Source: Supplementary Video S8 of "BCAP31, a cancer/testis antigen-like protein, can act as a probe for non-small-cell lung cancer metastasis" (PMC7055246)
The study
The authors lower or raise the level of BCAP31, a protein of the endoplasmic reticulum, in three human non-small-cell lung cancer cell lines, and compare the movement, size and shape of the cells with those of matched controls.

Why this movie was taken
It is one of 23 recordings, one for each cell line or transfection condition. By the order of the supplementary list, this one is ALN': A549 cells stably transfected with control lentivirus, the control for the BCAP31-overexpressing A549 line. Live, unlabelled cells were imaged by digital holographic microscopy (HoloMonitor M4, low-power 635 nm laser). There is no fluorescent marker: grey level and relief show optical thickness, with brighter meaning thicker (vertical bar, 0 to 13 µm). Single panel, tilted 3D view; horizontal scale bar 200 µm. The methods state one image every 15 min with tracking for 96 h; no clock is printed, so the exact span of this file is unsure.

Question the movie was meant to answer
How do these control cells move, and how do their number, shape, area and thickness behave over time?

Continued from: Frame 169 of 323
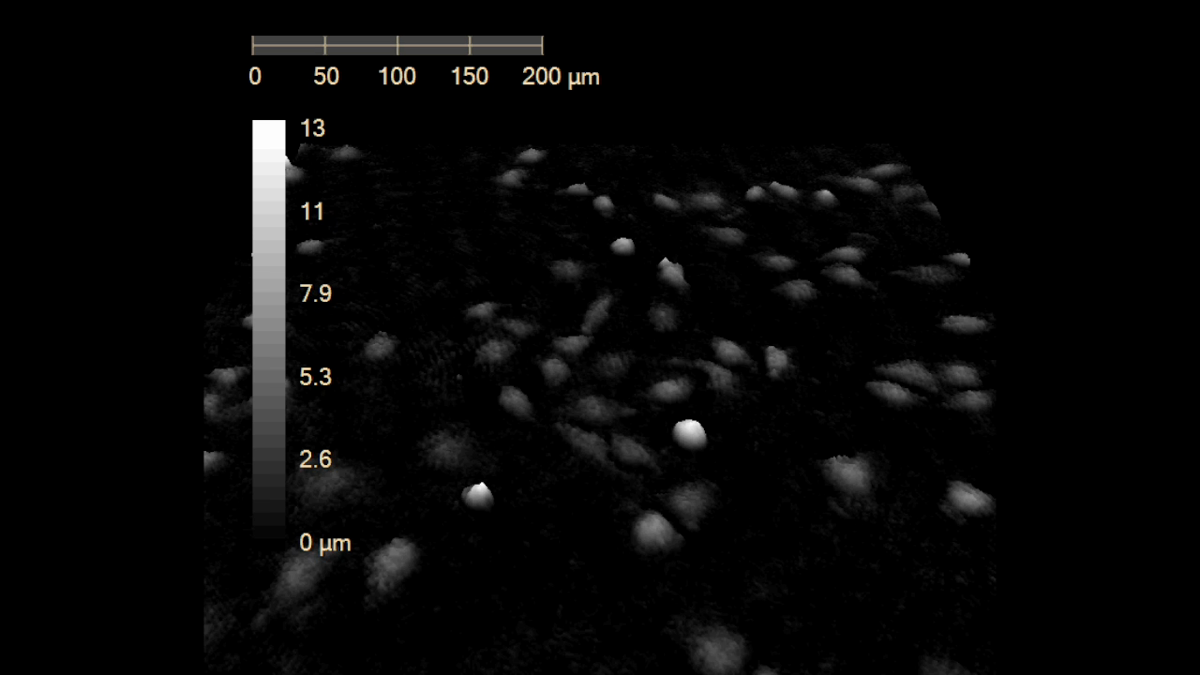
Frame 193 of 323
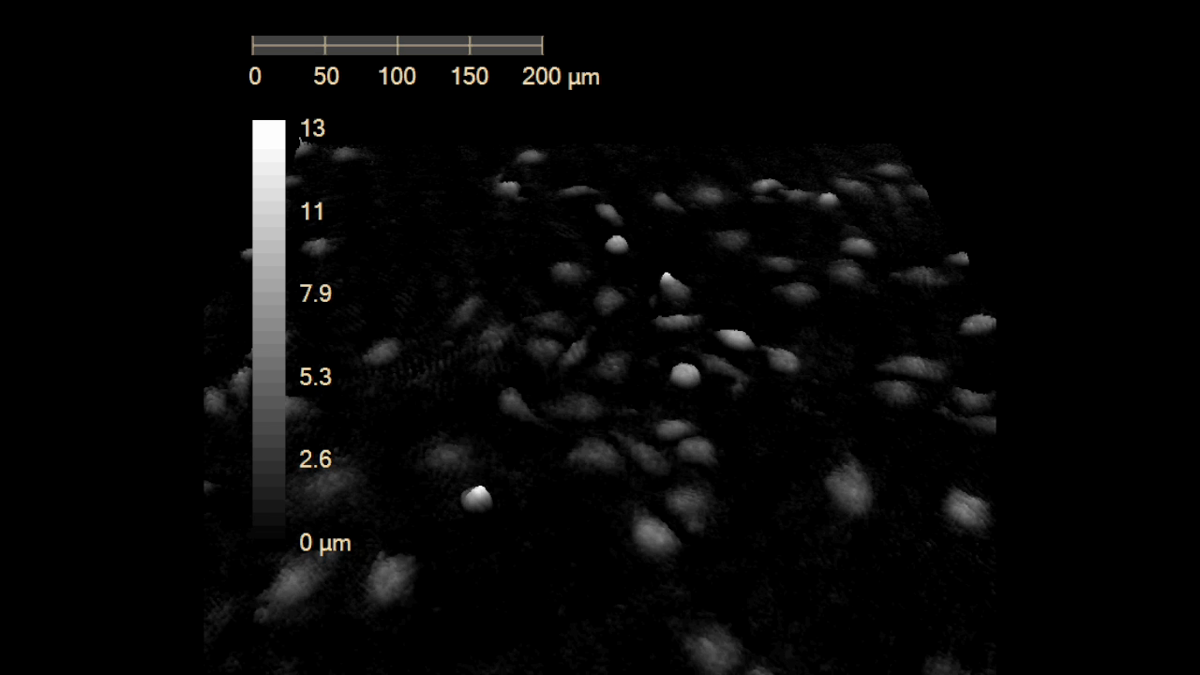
The A549 cells complete the mitosis suspected in the last interval. The tall dome at the central cluster's lower margin splits quickly into two touching domes, confirming that its rounding was mitotic rather than simple contraction. The daughters do not recover together: one lowers first while the other stays thick and bright, then both end as low, adjacent cells, probably as cortical tension falls and integrin adhesions re-form. Just above them, a broad cell partly encircled by a curved neighbour stays low until late, then becomes a compact, bright dome. It may be the next cell to enter mitosis, but it has not divided.

Nearby, two separate cells meet; one stretches and thickens while the other rounds up against it, and they then draw slightly apart, so the contact is brief. The large cell standing off the cluster extends a tapering process, then pulls it in without moving far, consistent with protrusion that failed to gain lasting grip. The isolated bright cell remains tall and undivided.

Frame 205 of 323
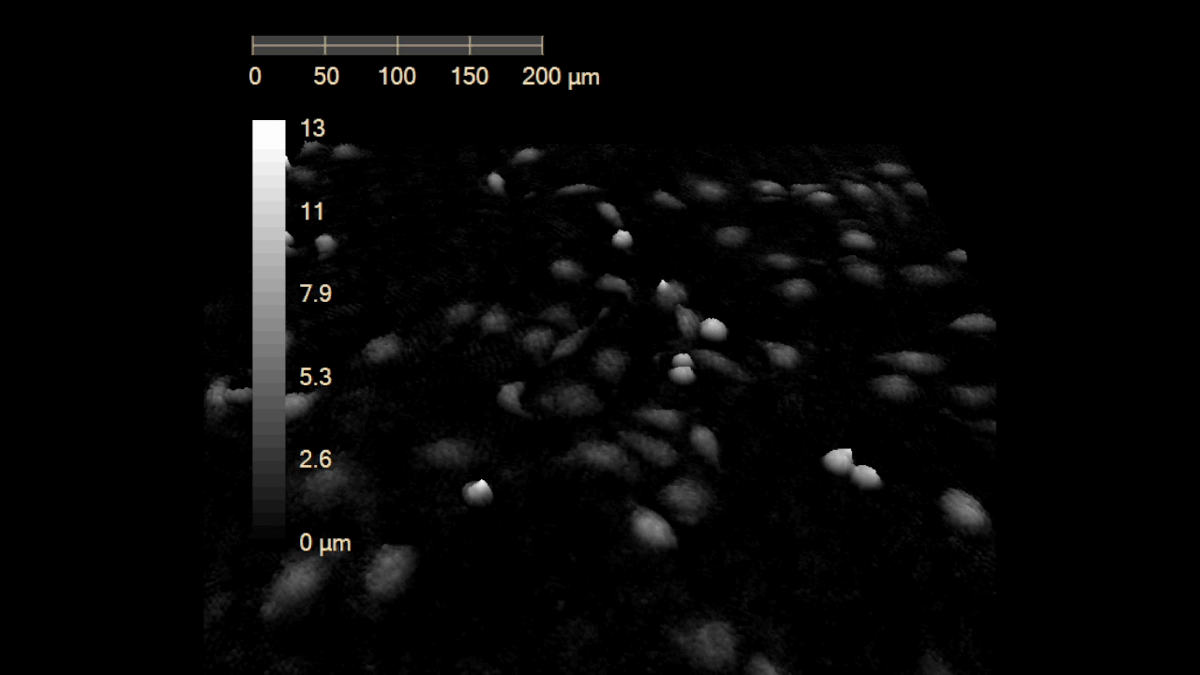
The A549 cells complete two divisions almost together. The compact dome beside the curved neighbour, only suspected of mitosis before, holds its shape for most of the interval and then splits into two touching domes, supporting mitotic rounding. The neighbour stays low and spread, so the loss of adhesion is specific to the dividing cell.

A broad, low cell standing alone beyond the cluster changes faster: it suddenly becomes one of the tallest domes, with a slightly uneven top, and ends as two bright domes joined at a narrow contact. Gathering a spread cell into a sphere explains its rise in thickness, without any need for rapid growth. Both daughter pairs remain thick, so re-spreading has barely begun.

Near the first pair, an elongated, already thick cell rounds up late, probably entering mitosis, though contraction after crawling is possible. Its neighbour shortens and turns toward it. The isolated bright cell remains undivided, so its prolonged rounding contrasts with these brief mitotic episodes.

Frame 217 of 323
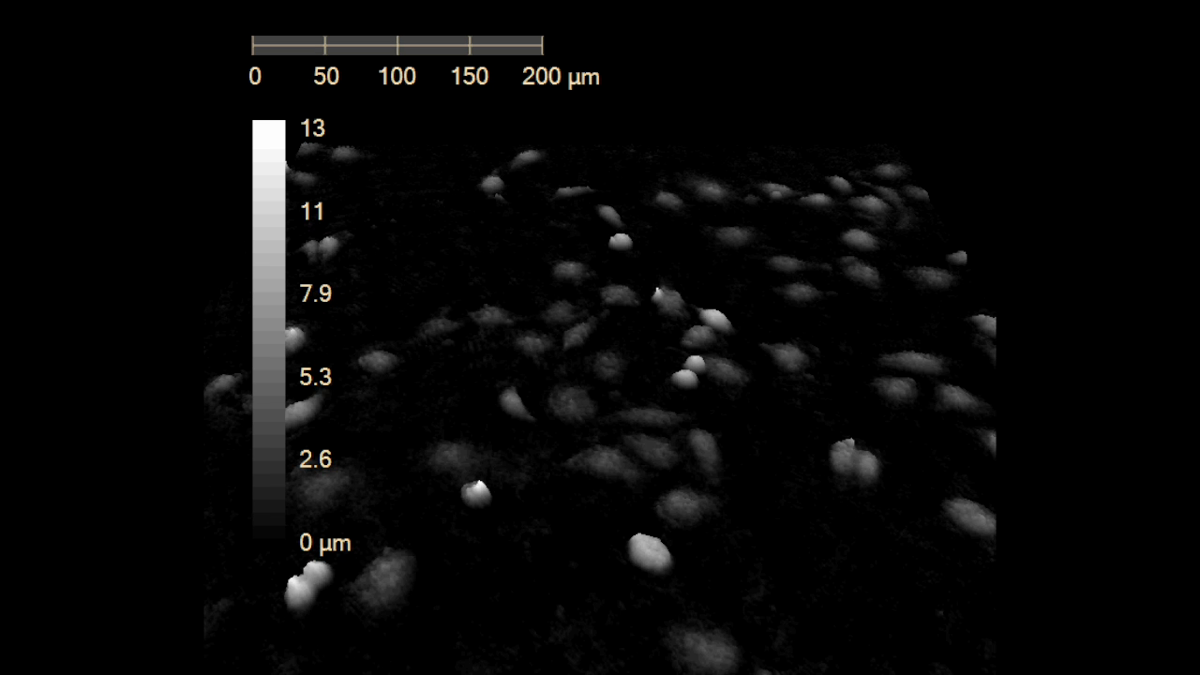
The A549 cells finish another rapid division while earlier daughters recover at different rates. One of the two broad, low cells nearest the viewer gathers into a tall, bright dome and then becomes two touching domes, fitting mitotic rounding and cytokinesis. Its neighbour stays spread, so the rounding belongs to that cell's own cycle.

The daughters beyond the cluster lower and widen while pressed side by side, probably as cortical tension falls and adhesions re-form. The pair inside the cluster instead stays compact and only swivels, although both divisions finished at about the same time. Crowding by the spread cell beside it might slow its re-spreading.

The dome just above that pair stretches into an oval without a cleft. This weakens the earlier mitotic reading and favours contraction between crawling steps, though anaphase elongation remains possible. At the cluster's near edge, a thick oval cell shortens, brightens and separates from its neighbour, perhaps entering mitosis. The isolated bright cell still does not divide.

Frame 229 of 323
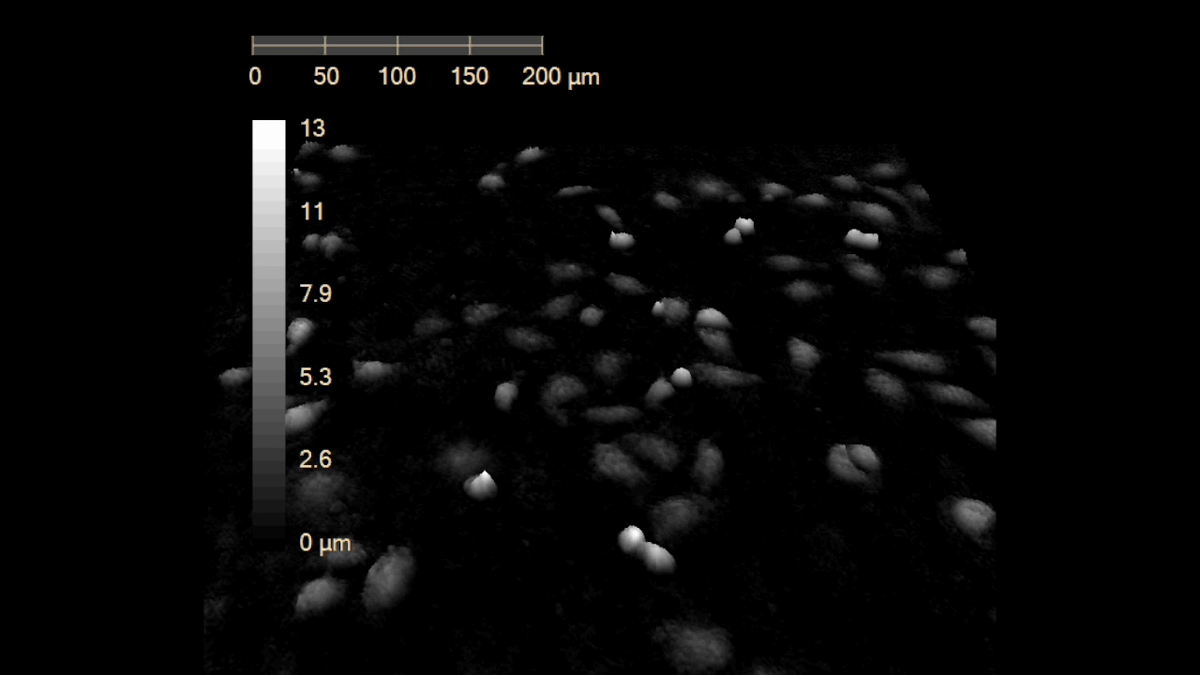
The A549 cells produce a burst of divisions, with three rounded cells cleaving by the end. The thick oval cell at the cluster's near edge contracts into a taller dome, then becomes two touching domes, confirming the suspected mitosis. Two low cells toward the far edge round up together and end as a bright pair and a two-lobed form, probably still in late cytokinesis. Their near-synchrony may be chance in a population cycling independently.

Earlier daughters show the reverse phase. The pair nearest the viewer separates and flattens quickly, as if adhesions re-formed on open substrate. Within the cluster, one daughter lowers and elongates while its sister stays compact, so crowding alone cannot set the pace. The daughters beyond the cluster remain in contact, one now curved around the other.

The oval dome above the cluster pair still does not cleave, favouring contraction. A curved cell nearby pulls in its tapered tail, probably by actomyosin. The isolated bright cell shifts slightly but remains undivided.

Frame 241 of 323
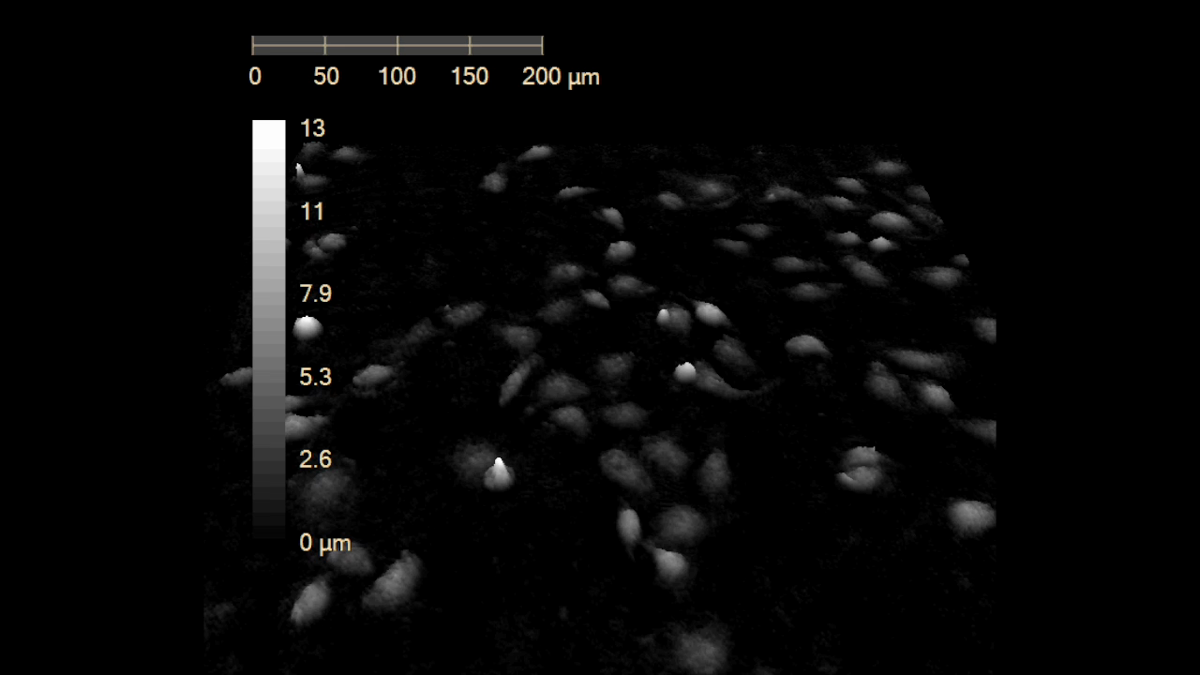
The A549 cells are mostly in the recovery phase of division, and the daughters are separating. Both far-edge pairs lower into distinct, spread cells, one pair sooner than the other, which confirms the two-lobed form as a late division. At the cluster's near edge, the two bright daughters first lower, then crawl apart. One becomes slender with a pointed tail and the other sends a thin process back toward it, so a last narrow contact may persist between them.

Inside the cluster, the compact daughter still stays tall, while its sister appears to have crawled away to join the low cells nearby. The oval dome above them flattens and draws out pointed ends without cleaving, so its rounding was most likely contraction. Elsewhere in the cluster, a compact cell extends into a spindle, and a curved neighbour pulls in its hooked tail.

At the side edge, one cell abruptly becomes a smooth, bright dome, possibly entering mitosis. The isolated bright cell becomes sharply peaked and makes its largest move so far, about its own width, just as a low, spread cell comes to abut it. It does not spread or divide, so it may be riding on or being pushed by its neighbour rather than crawling.

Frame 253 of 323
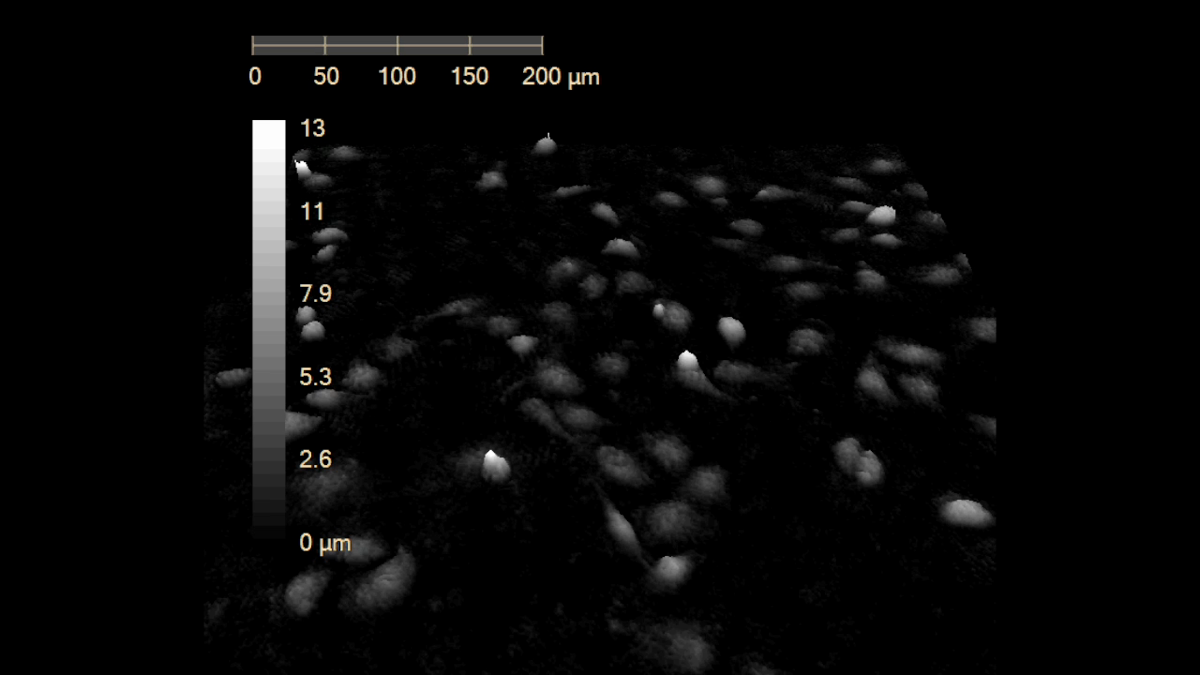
The A549 cells complete another division while their neighbours extend and contract. The dome at the side edge becomes two touching domes that stay smaller and lower, confirming that its rounding was mitotic. Toward the far edge, a broad cell suddenly gathers into a compact, bright dome, perhaps the next to enter mitosis.

The oval dome near the cluster pair first stretches into a spindle with a long trailing tail, then pulls the tail in and ends as a compact dome farther along. That order fits crawling, with actomyosin retracting the rear, although a new mitotic rounding is not excluded. The slender daughter at the cluster's near edge lengthens at both ends and stays linked to its sister by a thin process, so sister contact outlasts their first crawling apart. Above them, two low cells come together, and one extends a thin process toward the near group.

The still-compact daughter rises against the curved cell. The isolated bright cell remains undivided while the low cell lies against its side.

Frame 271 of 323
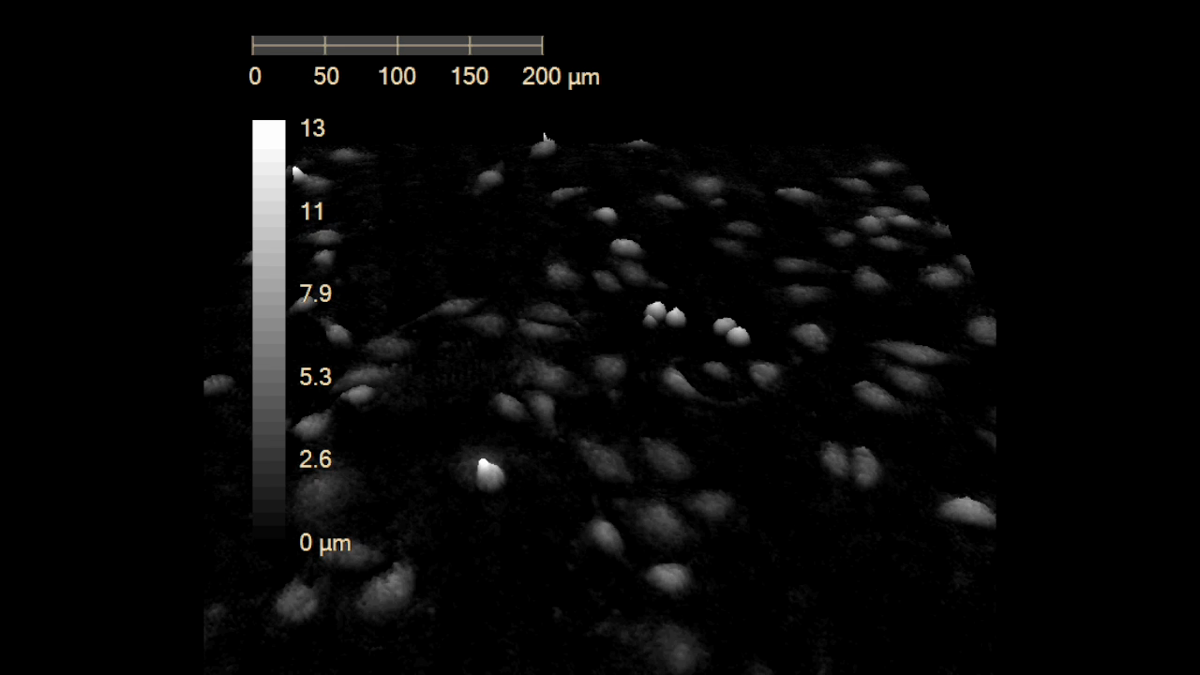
The A549 cells complete three divisions at closely spaced times. The bright far-edge dome rises further, broadens into two lobes and yields lower, adjacent cells, confirming mitosis. Above the curved cell, a broad cell gathers into a dome and splits in two; the small body that was already beside it persists as a third dome, so it is not a daughter. The dome that had pulled in its tail rounds further, elongates and cleaves. Its last compaction was therefore mitotic rounding rather than only rear retraction, so crawling can lead straight into division.

Elsewhere the cells are re-spreading and separating. The long-compact daughter drops abruptly and ends as a low cell cradled by the curved neighbour, whose tail lengthens; its cortical tension has probably fallen at last. At the cluster's near edge, the slender daughter draws in its processes and loses contact with its sister, probably through actomyosin contraction. The older pair beyond the cluster opens a gap. The isolated bright cell remains undivided.

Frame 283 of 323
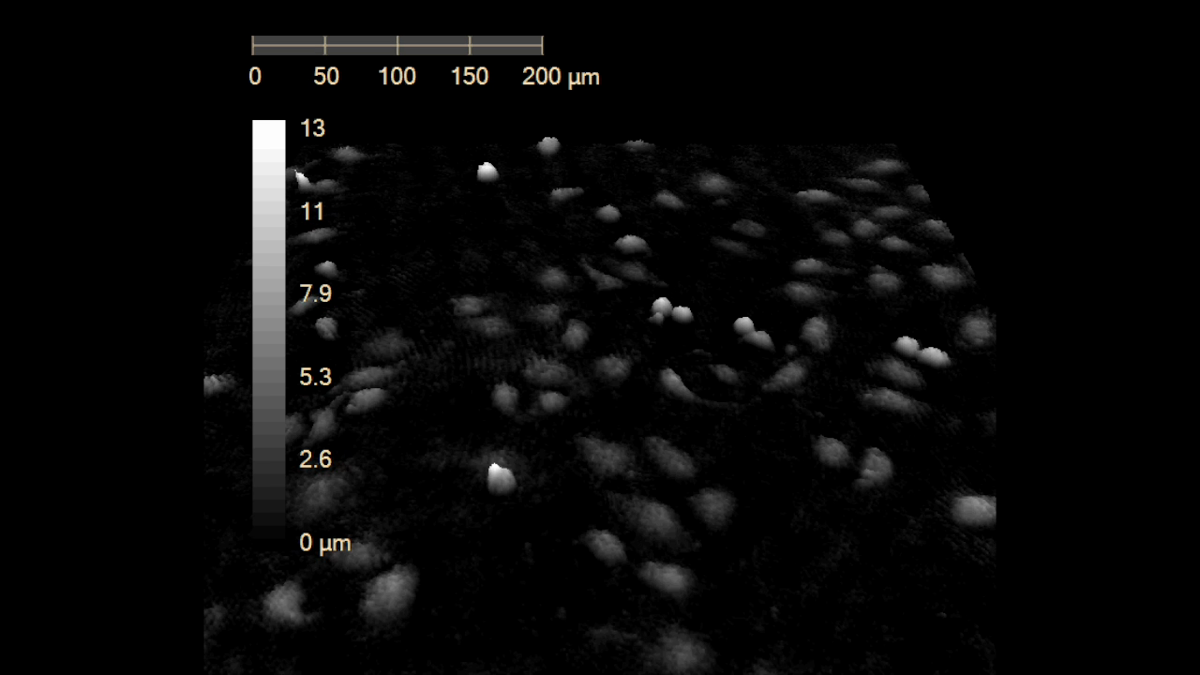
The A549 cells complete another division. The spindle-shaped, low member of the side trio gathers into a tall, slightly elongated dome, then becomes two touching domes. Its two neighbours stay spread, so rounding again follows that cell's own cycle. Going from full spreading to cleavage in so few images suggests that adhesion release, cortical tightening and cytokinesis follow closely. Near the far edge, another low cell turns compact and bright only at the end, perhaps entering mitosis.

The latest daughters recover unequally. In the pair above the curved cell, one sister lowers and widens while the other stays domed; the pair beside the small body remains compact. The older pair now moves clearly apart, one sister bending into a curved shape, probably as it extends a new protrusion.

Elsewhere, a cell with a long tail shortens into a compact form, consistent with rear retraction, while a neighbour of the curved cell stretches into a spindle. The isolated bright cell shifts slightly but remains undivided.

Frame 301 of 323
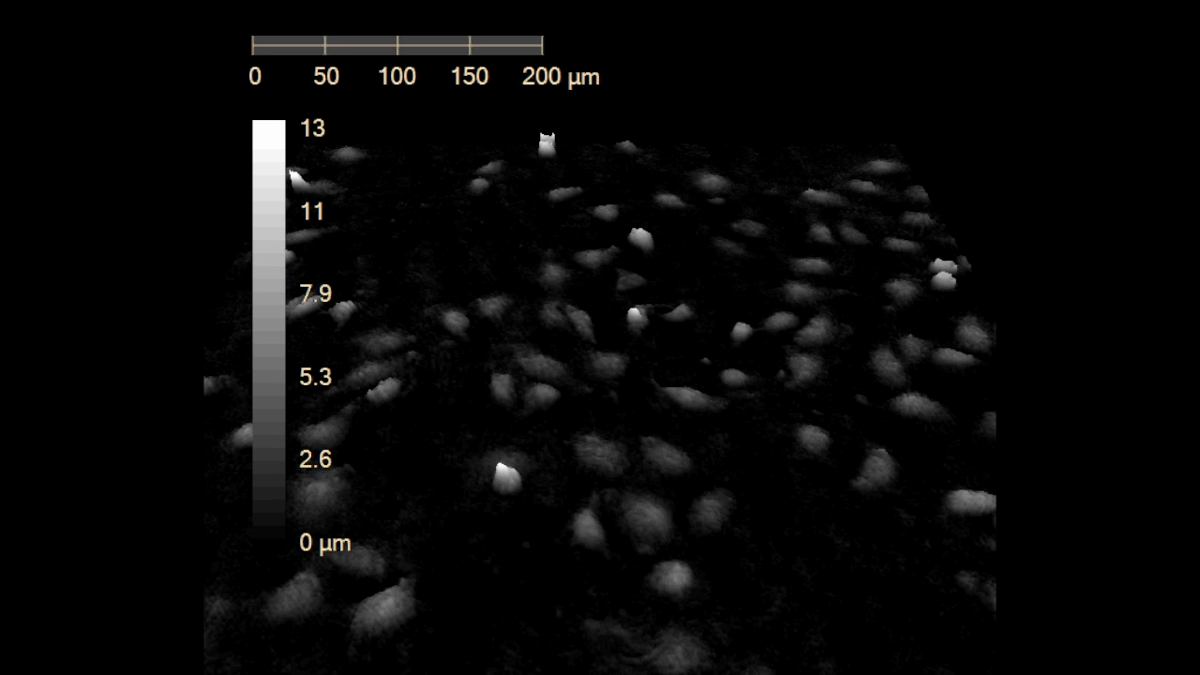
The A549 cells keep entering and leaving mitosis. At the side edge, a broad, low cell is replaced within one image step by two tall, touching domes, so rounding and cleavage probably both fell between recorded images; the pair lowers slightly but does not re-spread. Near the far edge, one bright dome lowers, splits and ends as two flat cells, confirming division. Its neighbour at the very border stays rounded and grows taller with a forked top, which might be mitosis. The same cell showed a similar forked outline near the start without dividing, so the fork is not evidence of cleavage.

Above the central cluster, a compact cell that has persisted undivided since the start thickens again at the end. It has peaked before without cleaving, so this is weak evidence for mitosis.

Earlier daughters are re-spreading. The side-trio pair flattens and parts quickly. The pair above the curved cell crawls apart but stays joined by a thin strand, either a leftover cytokinetic bridge or a stretched adhesion. Beside the small body, one sister flattens and extends a process while the other stays taller. The curved cell pulls in most of its tail, and the daughter it cradled rounds modestly as they separate, consistent with rear contraction. The isolated bright cell is still undivided.

